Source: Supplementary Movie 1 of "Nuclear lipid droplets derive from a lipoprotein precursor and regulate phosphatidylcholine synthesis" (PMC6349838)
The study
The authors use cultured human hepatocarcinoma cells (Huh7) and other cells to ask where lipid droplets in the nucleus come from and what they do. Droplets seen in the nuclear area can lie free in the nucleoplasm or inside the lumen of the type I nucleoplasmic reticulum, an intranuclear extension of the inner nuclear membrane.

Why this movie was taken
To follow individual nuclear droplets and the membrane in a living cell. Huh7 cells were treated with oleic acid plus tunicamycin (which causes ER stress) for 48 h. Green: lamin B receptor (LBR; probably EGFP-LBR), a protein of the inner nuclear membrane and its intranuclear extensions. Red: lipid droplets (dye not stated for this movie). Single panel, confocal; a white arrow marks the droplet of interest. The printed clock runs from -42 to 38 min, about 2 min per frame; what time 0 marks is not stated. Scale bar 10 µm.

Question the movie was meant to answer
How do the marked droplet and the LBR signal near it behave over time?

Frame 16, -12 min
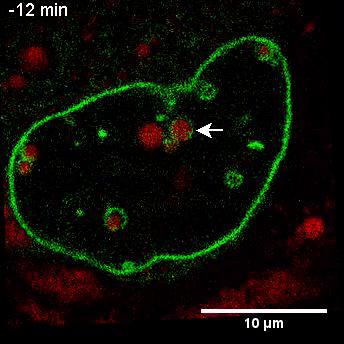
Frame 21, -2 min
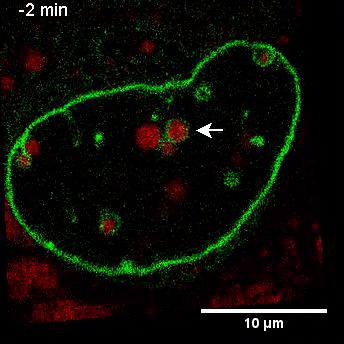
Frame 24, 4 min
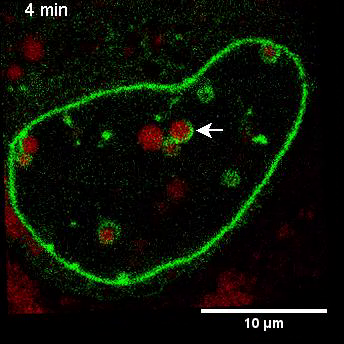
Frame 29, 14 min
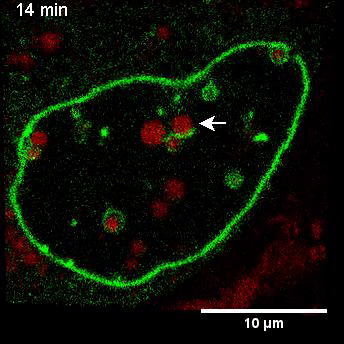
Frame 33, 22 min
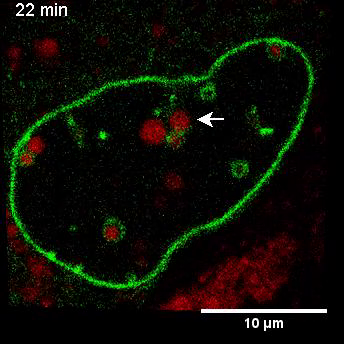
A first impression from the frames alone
Two droplets lose their LBR coats with different kinetics but the same one-sided end state. Seen: the larger rim-associated droplet goes bare first on its nucleoplasm-facing side from about -20 min, and is nearly bare by -2 min. The marked droplet switches from a grainy full coat at -2 min to a bare face at 0 min. Its LBR forms a crescent by 4 min and a short band beside the small droplet by 14 min. In both, the last LBR lies where the droplet touches another membrane-bearing structure. Per the notes, total LBR around the marked droplet holds while coverage shrinks, and falls only after about 16 min. Inference: a hole opens on the free face and the membrane recoils toward an anchored contact, much like dewetting from a droplet. LBR leaves or disperses in a later, separate step. Hole opening by edge tension predicts a sudden start, as in the marked droplet; slow peeling at the rim droplet may mean a different anchor, size or lamina attachment.

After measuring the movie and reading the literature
Droplet coats open suddenly, then bunch up slowly
In two clearly imaged fat droplets in the nucleus, and less surely in a third, the membrane marker around the droplet vanished from one side first, and what was left drew up over about 10 to 20 minutes into a smaller, brighter cap before fading.

In stressed, oleate-fed liver cells, fat droplets form inside pockets of the inner nuclear membrane and later lie bare in the nucleoplasm. The source paper says the pocket disintegrates. The first reader saw two droplets lose their LBR coat from one side and proposed hole opening with recoil, sudden in one and slow in the other.

What does not hold comes first. Different kinetics is not shown: each droplet is one event, both have fast loss of a sector and a slow sweep, and speeds are within about twofold. The last LBR is not always at an earlier contact: in Movie 2 most gathers away from the brightest earlier spot. LBR loss as a later step fits the marked droplet but not Movie 2, where the total falls as the arc shrinks.

The one-sided loss is real. The marked droplet is nearly fully coated until -2 min; by the next frame a 100-degree sector is at bare level (0.37 to 0.06). One edge then shifts only about 30 degrees while the other creeps towards it at about 0.08 um/min for some 20 min, and the remaining coat becomes about 1.8 times denser. The rim droplet goes through a similar sequence about 22 min earlier, but it drifts in focus, lies beside the bright rim and had a thin outer coat beforehand.

Movie 2 gives the second clear event: both edges converge into a bright cap that becomes a rod, leaves the surface and stays linked by a thin thread to a coated neighbour, which never opens. In Movie 3 perilipin-3 surrounds the droplet in one frame, supporting a breach. Its dim LBR falls at most angles, so the slow sweep is unresolved there and could be absent. The tally is two clear events and one weaker out of four.

Cause is untested. Edge tension closes holes, so opening needs another force, and the sweep is too slow for free recoil (inference). LBR moving within an intact membrane remains possible for the droplets measured. One step-size test failed to separate events from coated controls; the case rests on sectors that go bare and stay bare.

Fig. 3c already shows the crescent and final band at -2, 0, 4 and 18 min. In the passages read I found no kinetics, density rise, second droplet or detached cap, and ten title-and-abstract searches turned up none. This is a quantitative refinement of a published event, in two clear droplets at 2-min sampling in single planes. Faster 3D imaging with a lumenal marker and perilipin-3 on the same droplet would settle it.

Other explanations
1. Rotation of a permanent cap: about 5%. In Movie 1 one edge moves only about 30 deg while the other sweeps; in Movie 2 both edges converge; arc shrinks and density rises. Full 3D rotation was not imaged.

2. Focus drift uncovering an existing hole: about 5% for the two marked droplets (steady core red in Movie 1, steady radius in Movie 2, intact neighbour in Movie 2); about 25% for the rim droplet, whose red brightens and whose outer arc was already thin.

3. LBR redistributes in an intact, LBR-poor membrane: about 20%. LBR alone cannot exclude it. Perilipin-3 entry in Movie 3 and EM gaps in Fig. 3d speak against it, but on other droplets.

4. Even dissolution or bleaching: under 3% for the two marked droplets: density rises and other coated droplets stay coated. For Movie 3 even loss is not excluded.

5. Droplet already nucleoplasmic, with a membrane sheet coming and going (a referee's worry): about 5%; the perilipin-3 movie was the authors' answer.

6. Different mechanisms for the two Movie 1 droplets: cannot be tested from one event each.

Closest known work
PMC6349838 (source, opened at passages) is the nearest: same event, same droplet, same frames. It calls the event disintegration and, in what I read, gives no kinetics. Left as possibly new: the slow ordered sweep with rising LBR density (2 clear droplets, 1 weaker), the second opening in the Movie 1 nucleus, and the detached threaded cap (1 droplet, Movie 2).

PMC8846306 (review, opened at passages): same rupture model, at PML-II-rich or lamin/SUN1/LBR-depleted sites, citing the source and Ohsaki 2016; no retraction kinetics in those passages.

PMC13061601 (CLCC1, opened at passages): lumenal lipoprotein-like droplets with a surrounding bilayer in hepatoma cells; no release or coat retraction in those passages.

Abstracts only, from searches: PMC8208577, PMC7266991, PMC5261809, PMC9617480, PMC5490010 (other membranes or questions). Ohsaki 2016 was not found and not read.

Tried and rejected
- Different kinetics for the two droplets: not upheld; one event each, speeds within about twofold.
- Edge tension as opening force: rejected on physical grounds.
- Cap always at a pre-existing contact: not upheld by Movie 2.
- LBR conserved while the arc shrinks: holds for the Movie 1 marked droplet, fails for Movie 2.
- LBR draining through the thread into the Movie 2 neighbour: its total does not rise (about 300 before, 275 after).
- Bleaching, brightness jumps and focus loss for the Movie 1 marked droplet: rejected.
- Largest-step test between three-frame averages: failed to separate events from coated controls, and its largest value came from late clearing rather than the opening; I rely on lasting bare sectors, a choice made after seeing the data.
- Retraction in Movie 3: not measurable; LBR falls at most angles, dim and near the rim.
- Needed but not possible here: 3D, faster sampling, lumenal marker, same-droplet LBR and perilipin-3 of adequate brightness.

